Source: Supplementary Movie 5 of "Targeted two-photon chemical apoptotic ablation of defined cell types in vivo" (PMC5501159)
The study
The authors label cell nuclei in living animals with the DNA-binding dye Hoechst 33342, briefly scan one nucleus (8 × 8 µm region, 775 nm) with a femtosecond two-photon laser to bleach the dye, and follow what happens to that cell. They call this treatment 2Phatal.

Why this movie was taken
It is part of the work on calcium in treated neurons of the mouse cortex, imaged in vivo by two-photon microscopy in awake, head-fixed mice. The neurons express the calcium indicator GCaMP6s (brighter when calcium rises), from a virus or a transgene; which one is not stated for this movie. The display runs from dark blue (weak signal) to green (strong signal). Left panel: a normal, untreated cell; right panel: a 2Phatal cell, about 2 h after bleaching. The printed clock runs from 0 to 299 s and does not start at the bleaching. On-screen text names a cytoplasmic (blue) and a nuclear (red) measurement. The movie ends on a still comparing 0 s and 299 s; its red arrows are not explained. Scale bars 10 µm.

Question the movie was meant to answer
Does the GCaMP6s signal in the cytoplasmic and nuclear compartments change during the recording, and does it differ between the normal and the treated cell?

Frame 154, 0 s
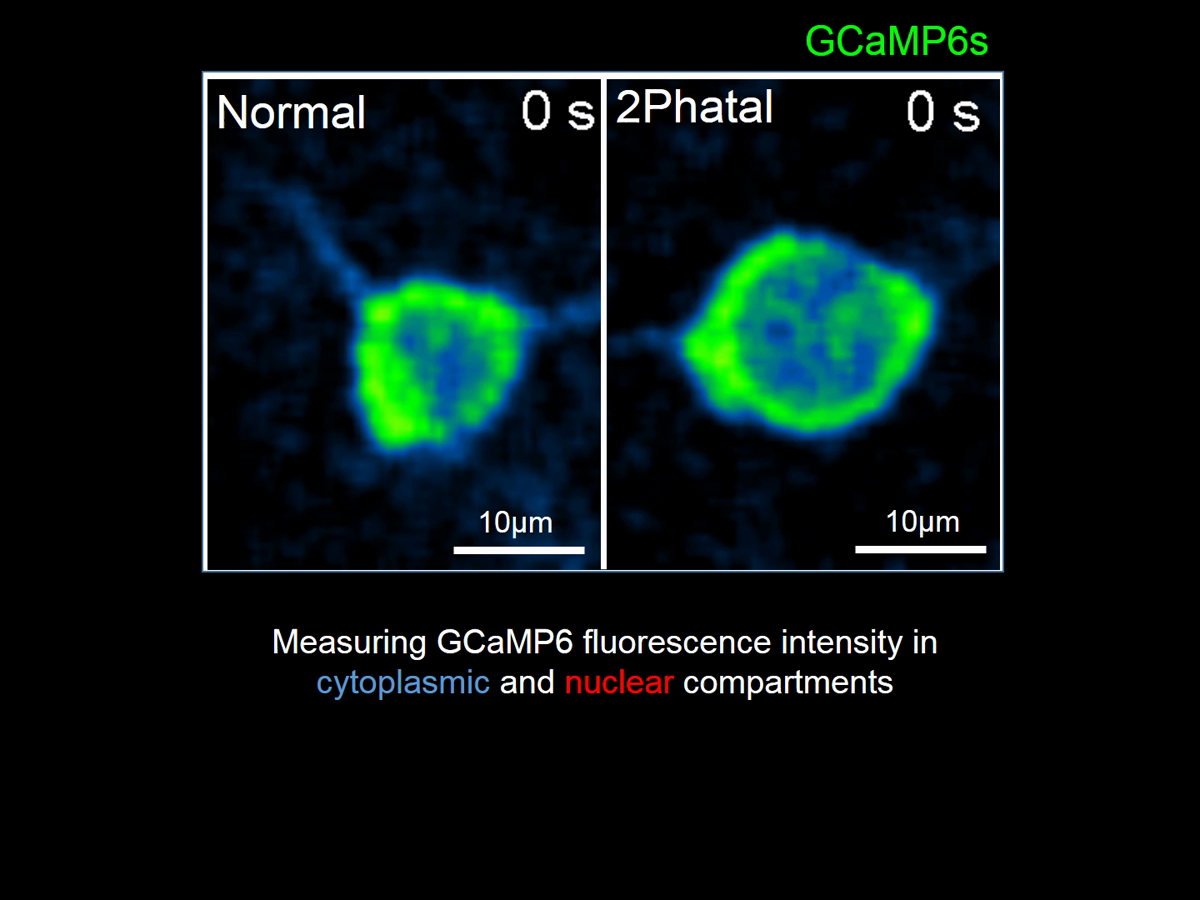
Two cortical neurons in a living mouse report their calcium through GCaMP6s, a protein that fluoresces more strongly when calcium binds its calmodulin domain. In a healthy neuron, pumps and exchangers hold resting calcium near 100 nM, and spikes let in brief pulses through voltage-gated channels; GCaMP6s reports these as transients lasting a second or more. The indicator is made in the cytoplasm and, in other work, stays largely out of the nucleus while the neuron is healthy; filled nuclei accompany long viral expression and failing health [PMC4177405]. Nuclear signal therefore depends on both calcium and how much indicator has entered. The recording asks whether DNA-targeted damage, about 2 h old, has disturbed either compartment.

At the start, both neurons keep the expected arrangement: a bright cytoplasmic shell surrounds a dimmer nucleus, so the compartments remain distinct. The normal soma gives off two processes and has its thickest cytoplasm on one side. The treated soma is larger, about 230 against 150–170 µm² in section, with a thin rim around a broad nucleus. The fine dark patches in that nucleus could be nucleoli or dense chromatin, but in a single frame they may equally be photon noise. Its size could reflect cell type, focal plane or swelling, and without a pre-bleach image I can't choose. The treated cell shows no overt collapse or blebbing, and one frame cannot reveal its calcium dynamics.

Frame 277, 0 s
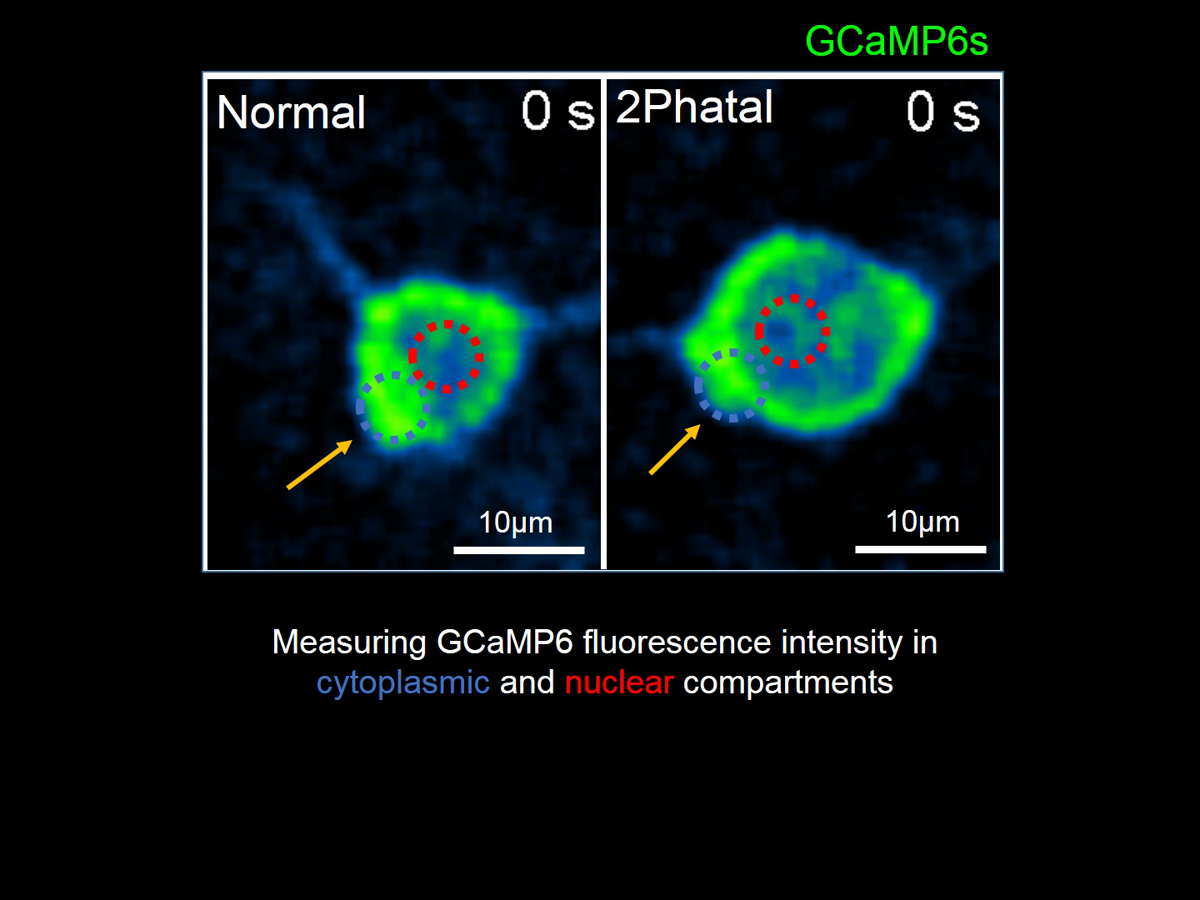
Neither neuron has changed: the clock still reads 0 s, so this interval carries no calcium dynamics. The authors have only marked the two compartments they will follow in each cell.

The normal neuron is sampled in its thickest cytoplasm and near the middle of its nucleus. The treated neuron is sampled where its cytoplasm widens near the base of a process, but its rim is thin there, so the region also takes in some space outside the cell and probably a little nucleus. The outside space would lower the cytoplasmic reading below the true shell brightness, so the two treated-cell readings are not strictly comparable. Its nuclear region lies well inside the nucleus and averages over the fine dark patches, so noise in single spots will matter little.

Following both compartments helps with interpretation. In hippocampal neurons calcium crosses the nuclear envelope without a detectable barrier [PMC1950097], so a rise in both compartments would suggest a calcium signal, whereas a slow gain in the nucleus alone could also mean indicator leaking in.

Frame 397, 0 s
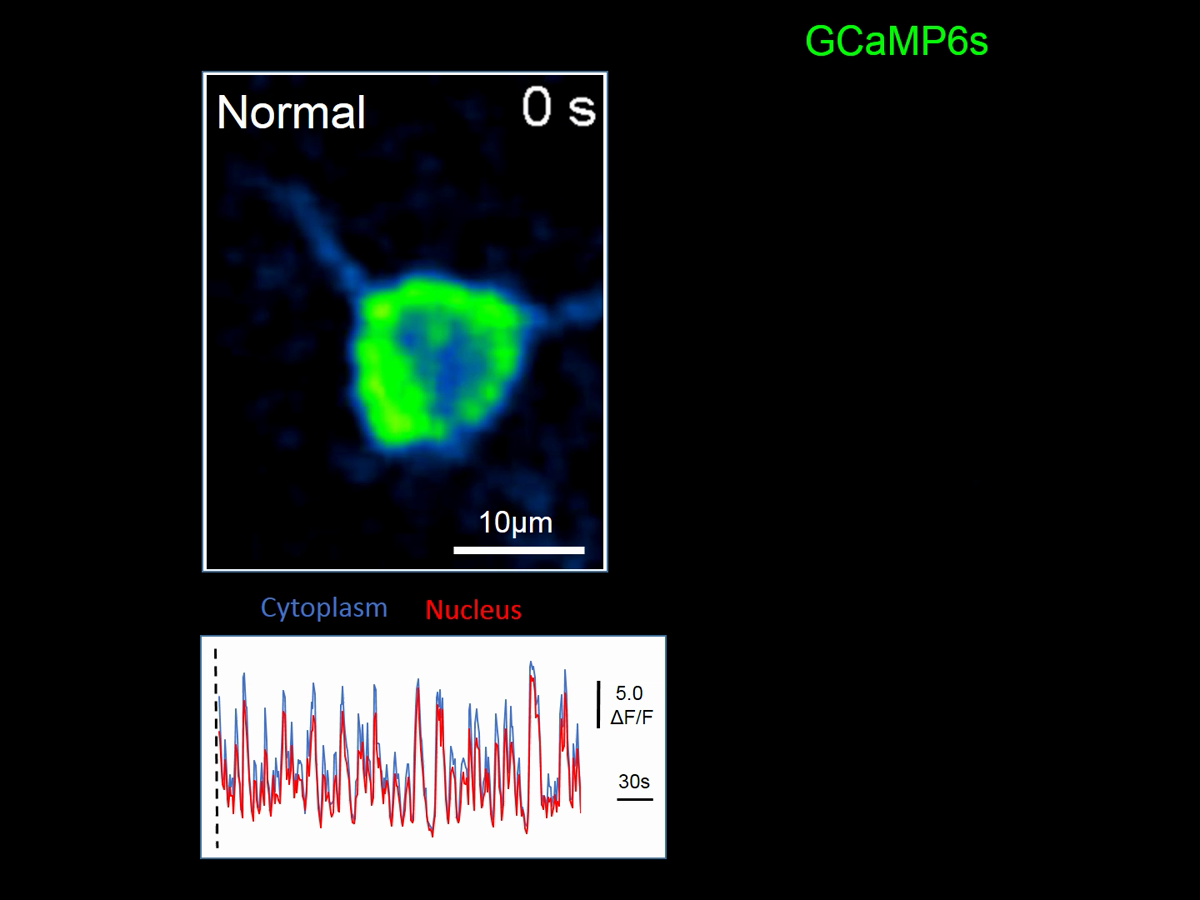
The normal neuron is repeatedly loading and clearing calcium. Its image is still at 0 s, but the authors now show the whole recording as a trace: over about 300 s, nearly thirty transients rise sharply and fall within seconds, the larger ones by about 10–15 ΔF/F. In an awake mouse these are probably bursts of spikes opening voltage-gated channels, with pumps and exchangers then restoring low calcium. A broader event near 260 s suggests a longer burst.

The nucleus follows the cytoplasm almost peak for peak, usually slightly lower, and both return to similar troughs without sustained drift. This fits calcium passing quickly through nuclear pores, and argues against indicator steadily leaking in. Some nuclear signal may be out-of-focus cytoplasm, which would exaggerate the match. The trace begins well above its troughs, so the opening image probably caught this cell during a transient, not at rest.

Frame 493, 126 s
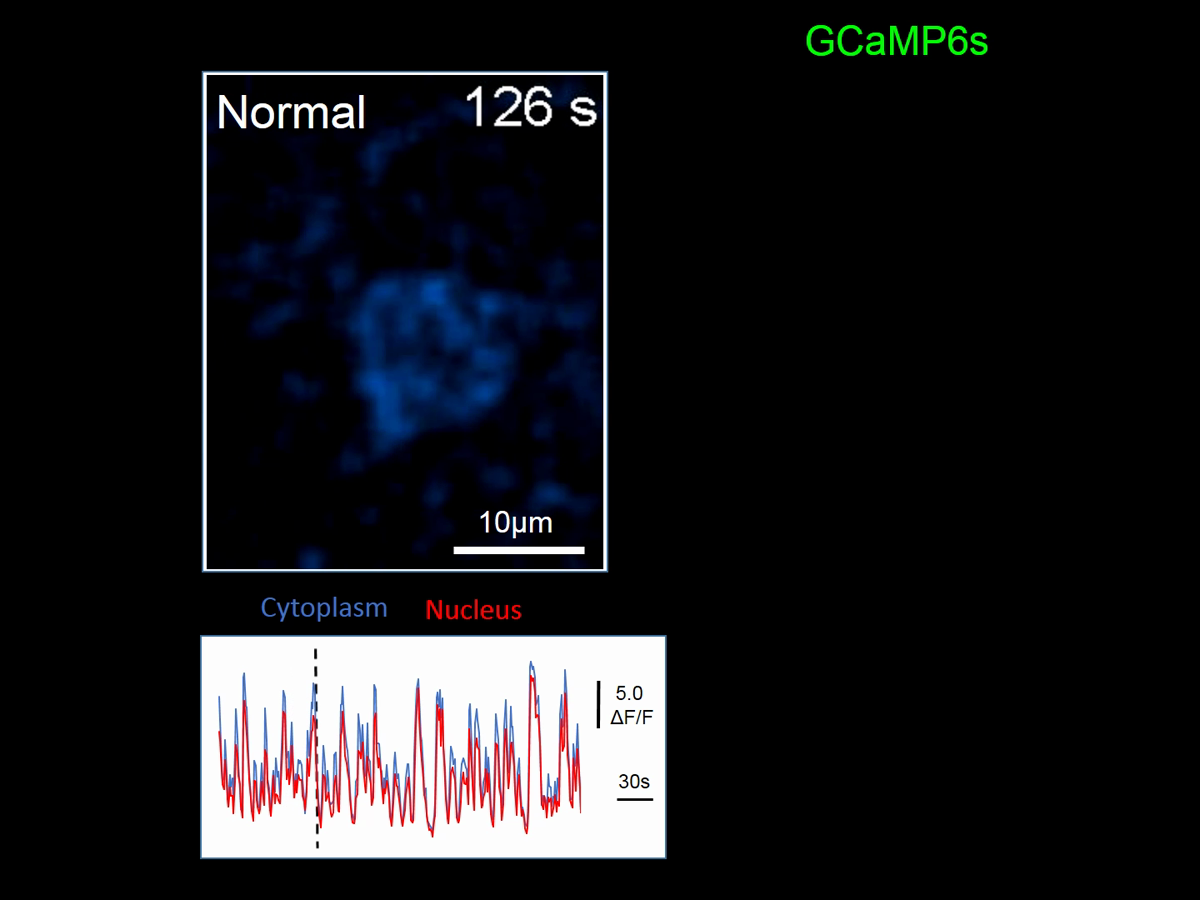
The normal neuron keeps loading calcium and clearing it again, without lasting change. It drops out of its opening transient within about 2 s and is faint by 7 s, loads again at about 15 s, is nearly empty at 18 s, and at 21 s is brighter than at the start, with the nucleus filled in under a still brighter cytoplasm. More than half a dozen further transients follow, the largest near 55, 76 and 102 s, so its dim state at 42 s, partial brightness at 63 s and faint outline at 126 s are moments between or on the flanks of separate events. This reversibility argues against bleaching or loss of indicator; GCaMP6s is simply very dim at low calcium. At 84 s the cell almost vanishes, only for about one sampled frame, so brain motion may add to that low.

The processes show up best when the soma is bright, as expected if spikes admit calcium there too. Both compartments rise and fall together, so the nucleus is probably following cytoplasmic calcium. The cursor lags the clock here; read by clock, the peaks and troughs of the trace match the images.

The opening image did catch a transient, as suspected, so its bright shell was not a resting baseline; at low calcium the compartments barely differ.

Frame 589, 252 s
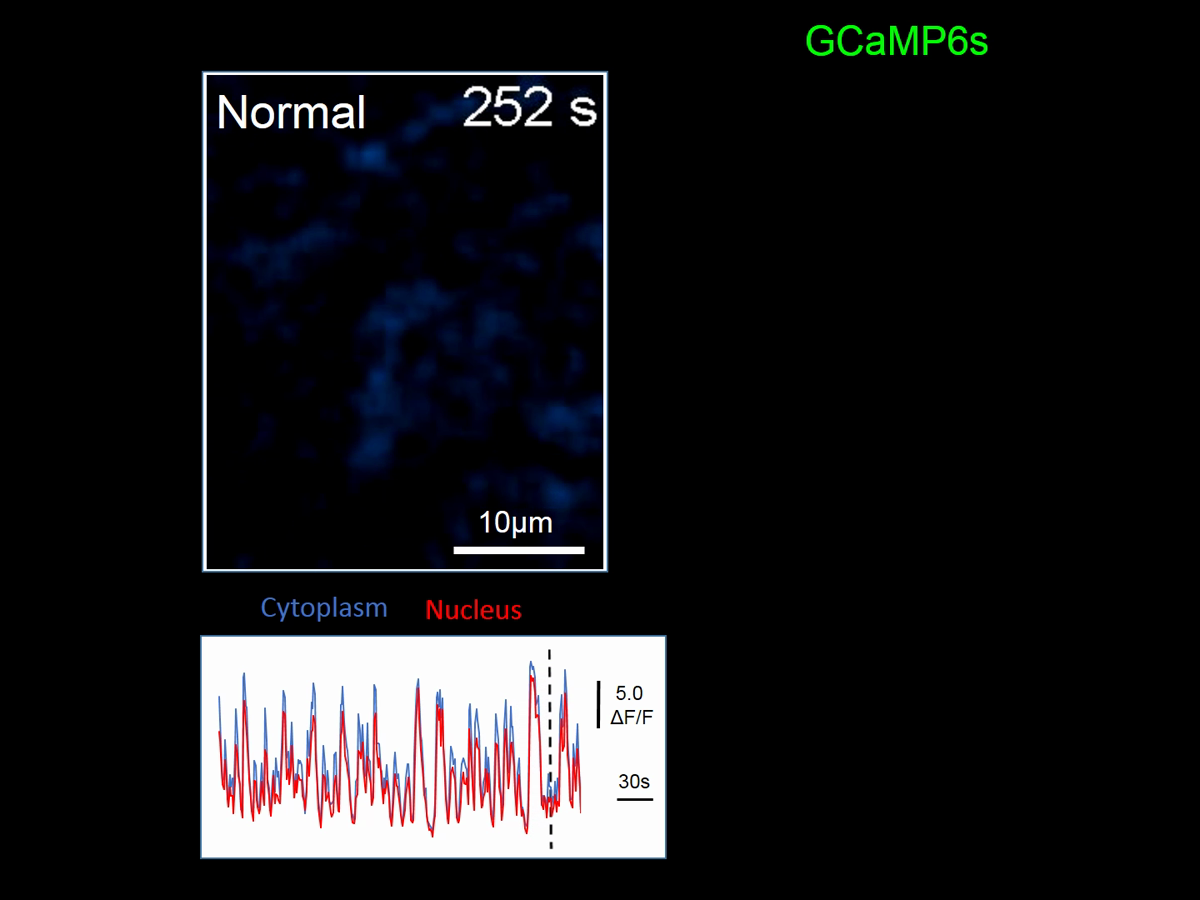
The normal neuron goes on firing calcium transients and recovering from each, with no sign of rundown. After a large transient at about 129 s, it is partly loaded at 147 s and rises again to a peak near 163 s, with the soma still bright at 167 s. It then nearly disappears at about 173–176 s before one of its strongest and longest events so far, at about 178–184 s, which has largely cleared by 190 s. It is bright again at 211 s with a process lit, faint at 232 s, bright once more near 240 s, and almost lost at 252 s. These are separate transients, irregular in size and spacing, rather than a slow oscillation.

The nucleus brightens with the shell in each large event but stays dimmer, probably because it holds less indicator, and it does not retain signal afterwards. The thick cytoplasm on one side is the last to fade each time; this probably reflects more indicator-filled cytoplasm there, not a local calcium source.

The near-blank cell at 252 s matches a trace trough just before the broad event near 260 s. The cursor now runs ahead of the clock, so it is not synchronized with it.

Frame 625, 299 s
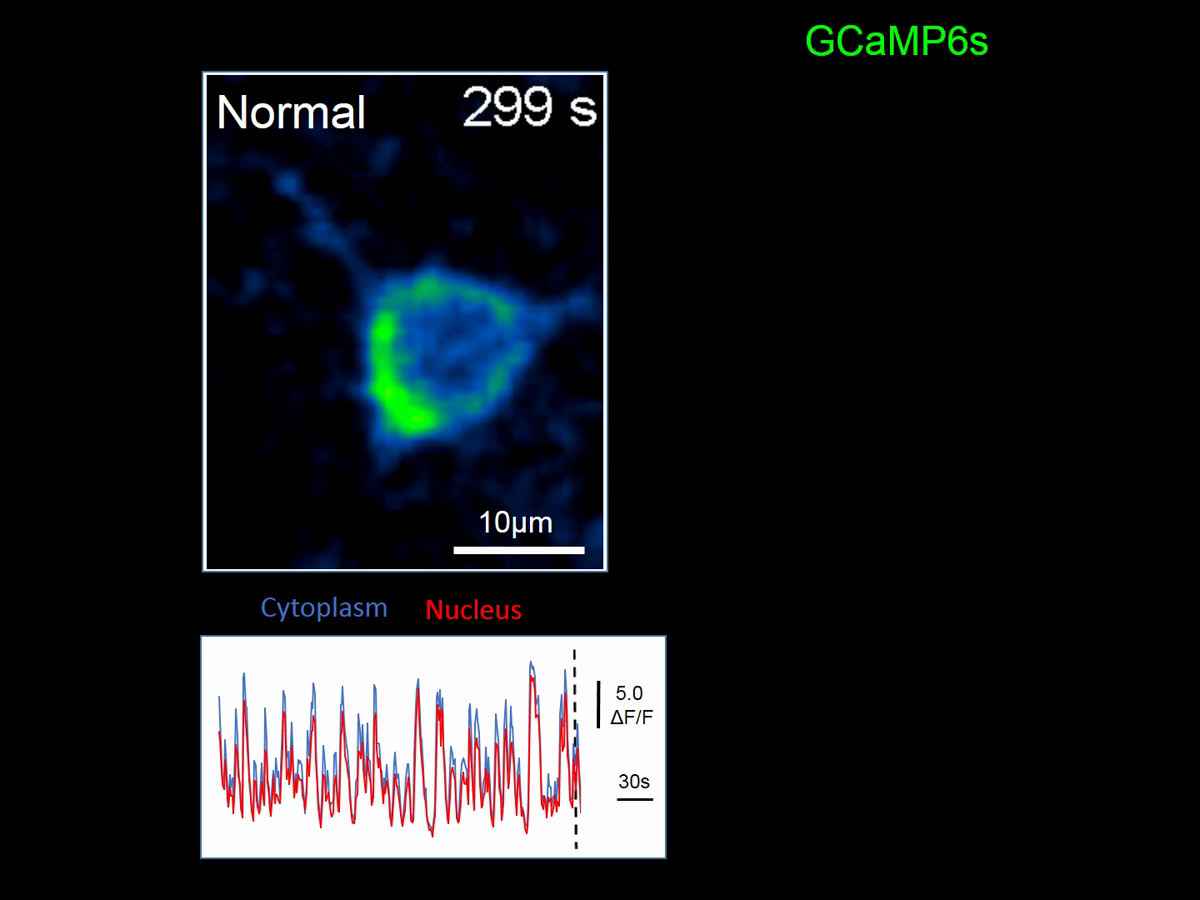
The normal neuron ends the recording still able to load calcium heavily and clear it within seconds. It goes from almost invisible at 252 s to its brightest state of the recording at 256–261 s, with the nucleus strongly lit and both processes visible. By 266 s both compartments are faint. By the clock, this is the trace's broad event, which fits sustained firing followed by prompt extrusion and uptake of calcium once the burst stops. After a quieter stretch with one small transient near 271 s, a second large one lights soma and nucleus at 282–285 s and has largely cleared by 289 s. Two smaller ones follow, near 295 and 299 s, with the cell faint between them.

The nucleus empties along with the cytoplasm even after these large loads, further evidence against trapped calcium or accumulating indicator. Fine dark mottling appears inside the lit nucleus here too, but it mostly changes from frame to frame, so it should not be read as nucleoli or as a mark of a treated cell.

At 299 s the neuron again shows a bright shell around a dimmer nucleus, but both are clearly dimmer than in the opening image. Each is a snapshot on a different transient, so the shared arrangement shows preserved structure and the difference shows only the calcium state of that moment.

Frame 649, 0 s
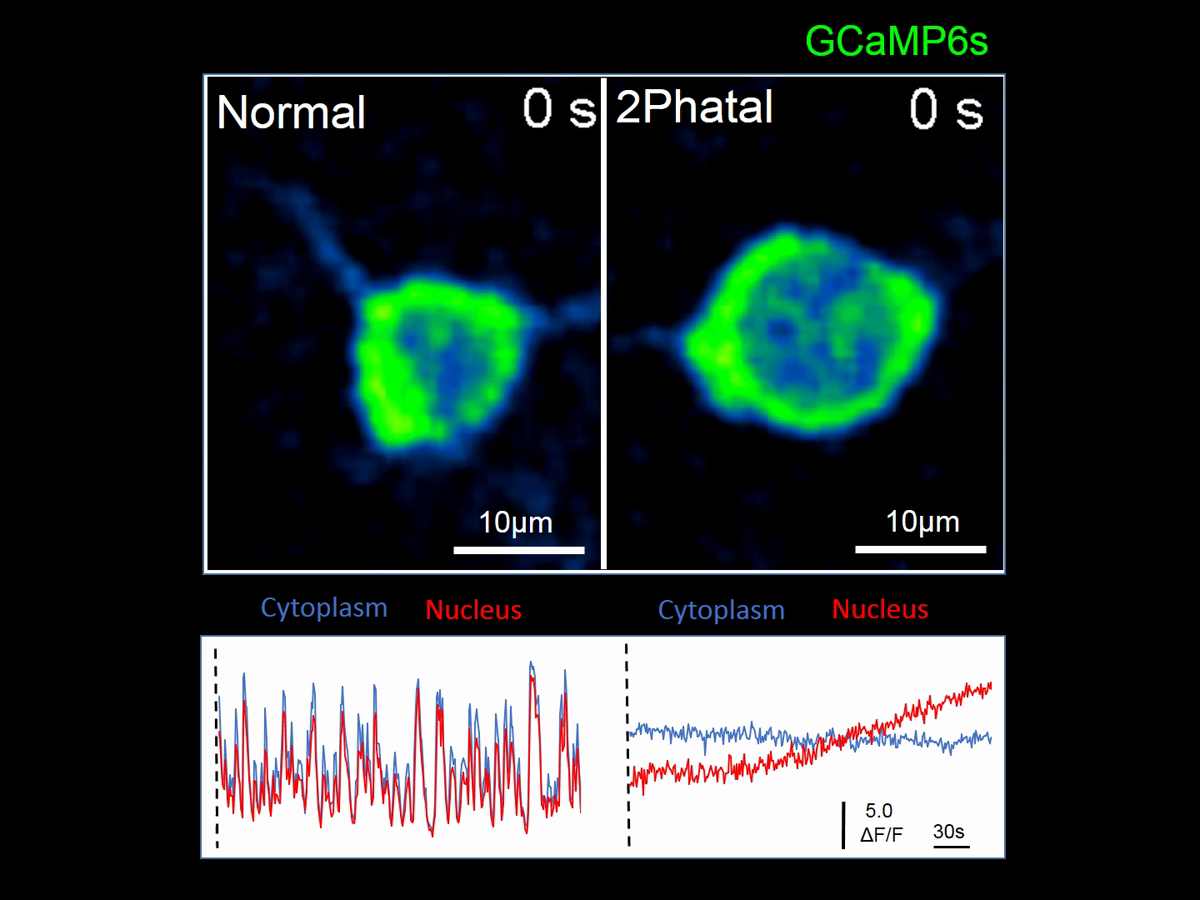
The treated neuron has lost the normal cell's rhythm of loading and clearing calcium, and its nucleus gains signal on its own. Its image is still at 0 s, but its full trace is now shown: no discrete transients appear in either compartment over about 300 s, although the trace is quiet enough that a rise of about 2 ΔF/F would stand out. The cytoplasm stays nearly flat, slipping by about 1 ΔF/F, so its bright shell at 0 s is a sustained state rather than a caught spike burst. This fits silenced firing with raised calcium or a near-saturated indicator; brightness alone can't separate these.

The nuclear signal starts about 4–5 ΔF/F below the cytoplasm and, after a small early rise, holds for roughly 100 s. It then climbs by about 9 ΔF/F, crossing the cytoplasmic trace near 180 s and still rising at the end. Calcium normally equilibrates through nuclear pores within seconds [PMC1950097], so a slow nuclear-only rise probably means indicator is entering, perhaps through a failing nuclear barrier; injured neurons with high calcium elsewhere take up GCaMP this way, partly through the protease calpain [PMC11232372]. Local nuclear calcium release remains possible. The crossing need not mean equal calcium, since each compartment's indicator content and ΔF/F baseline matter too.

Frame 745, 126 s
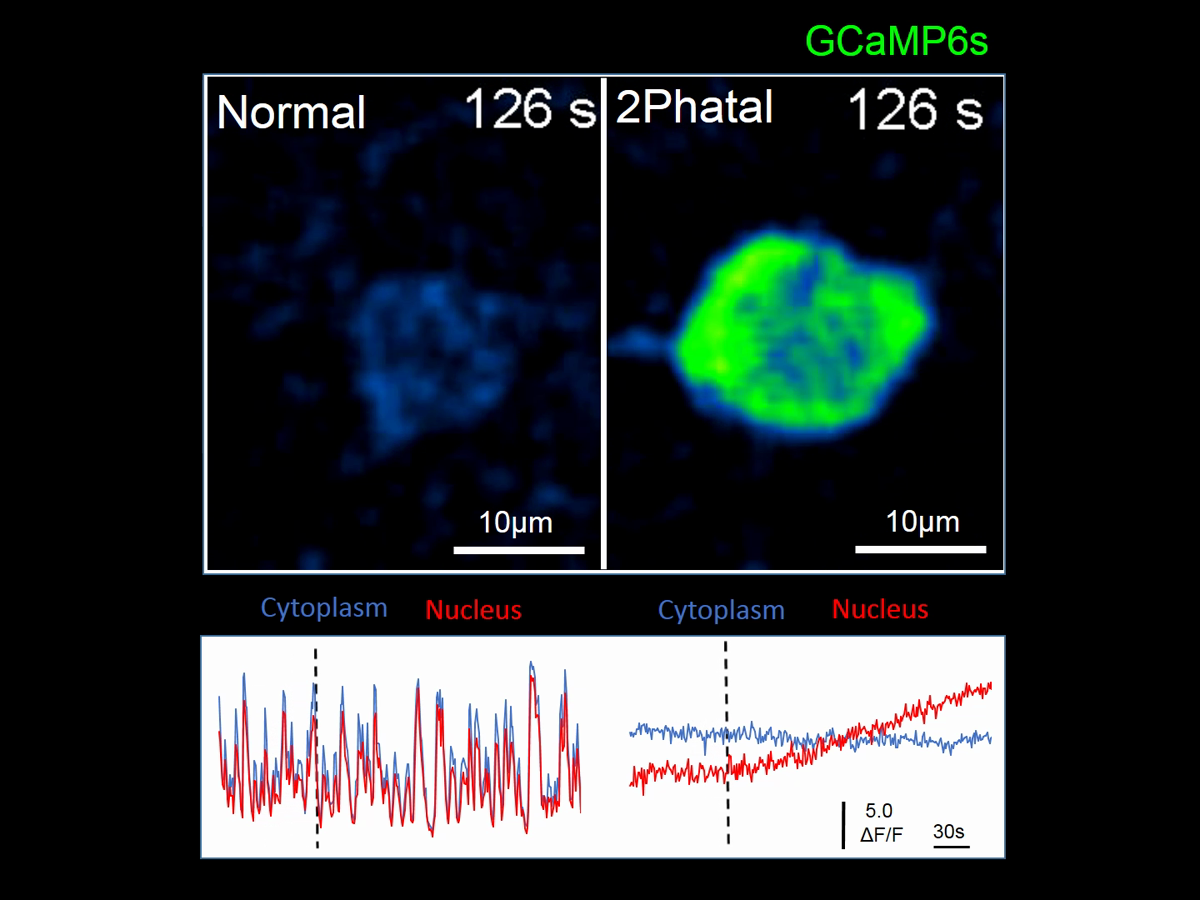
The treated neuron holds a sustained high GCaMP6s signal while its nucleus begins to gain signal. Its cytoplasm stays bright at every moment sampled, whereas the normal neuron clears almost completely between transients. This supports persistently raised calcium in the treated cell, although a heavy indicator load could contribute.

The treated nucleus keeps a recognizable border for about 100 s, at a little under 60% of the shell's brightness. The opening frame catches it at its dimmest; it brightens over the first few seconds, probably as focus settles, then holds. From about 100 s it starts to rise, gaining about 1 ΔF/F by 126 s. The first gain is slightly larger beside the process-bearing side of the rim, but the effect is small and a slight focal shift could bring cytoplasm over the nucleus there. A soluble indicator that crossed the envelope should also mix through the nucleus within seconds, so the pattern says little about where it enters.

The round dark spot seen at 0 s is gone within about 2 s and does not return, so it was noise rather than a nucleolus. Broader, fainter dim zones do persist for the first 95 s and may be dense chromatin or nucleoli. The soma keeps its size and outline without blebbing, so the nuclear change is beginning without overt collapse.

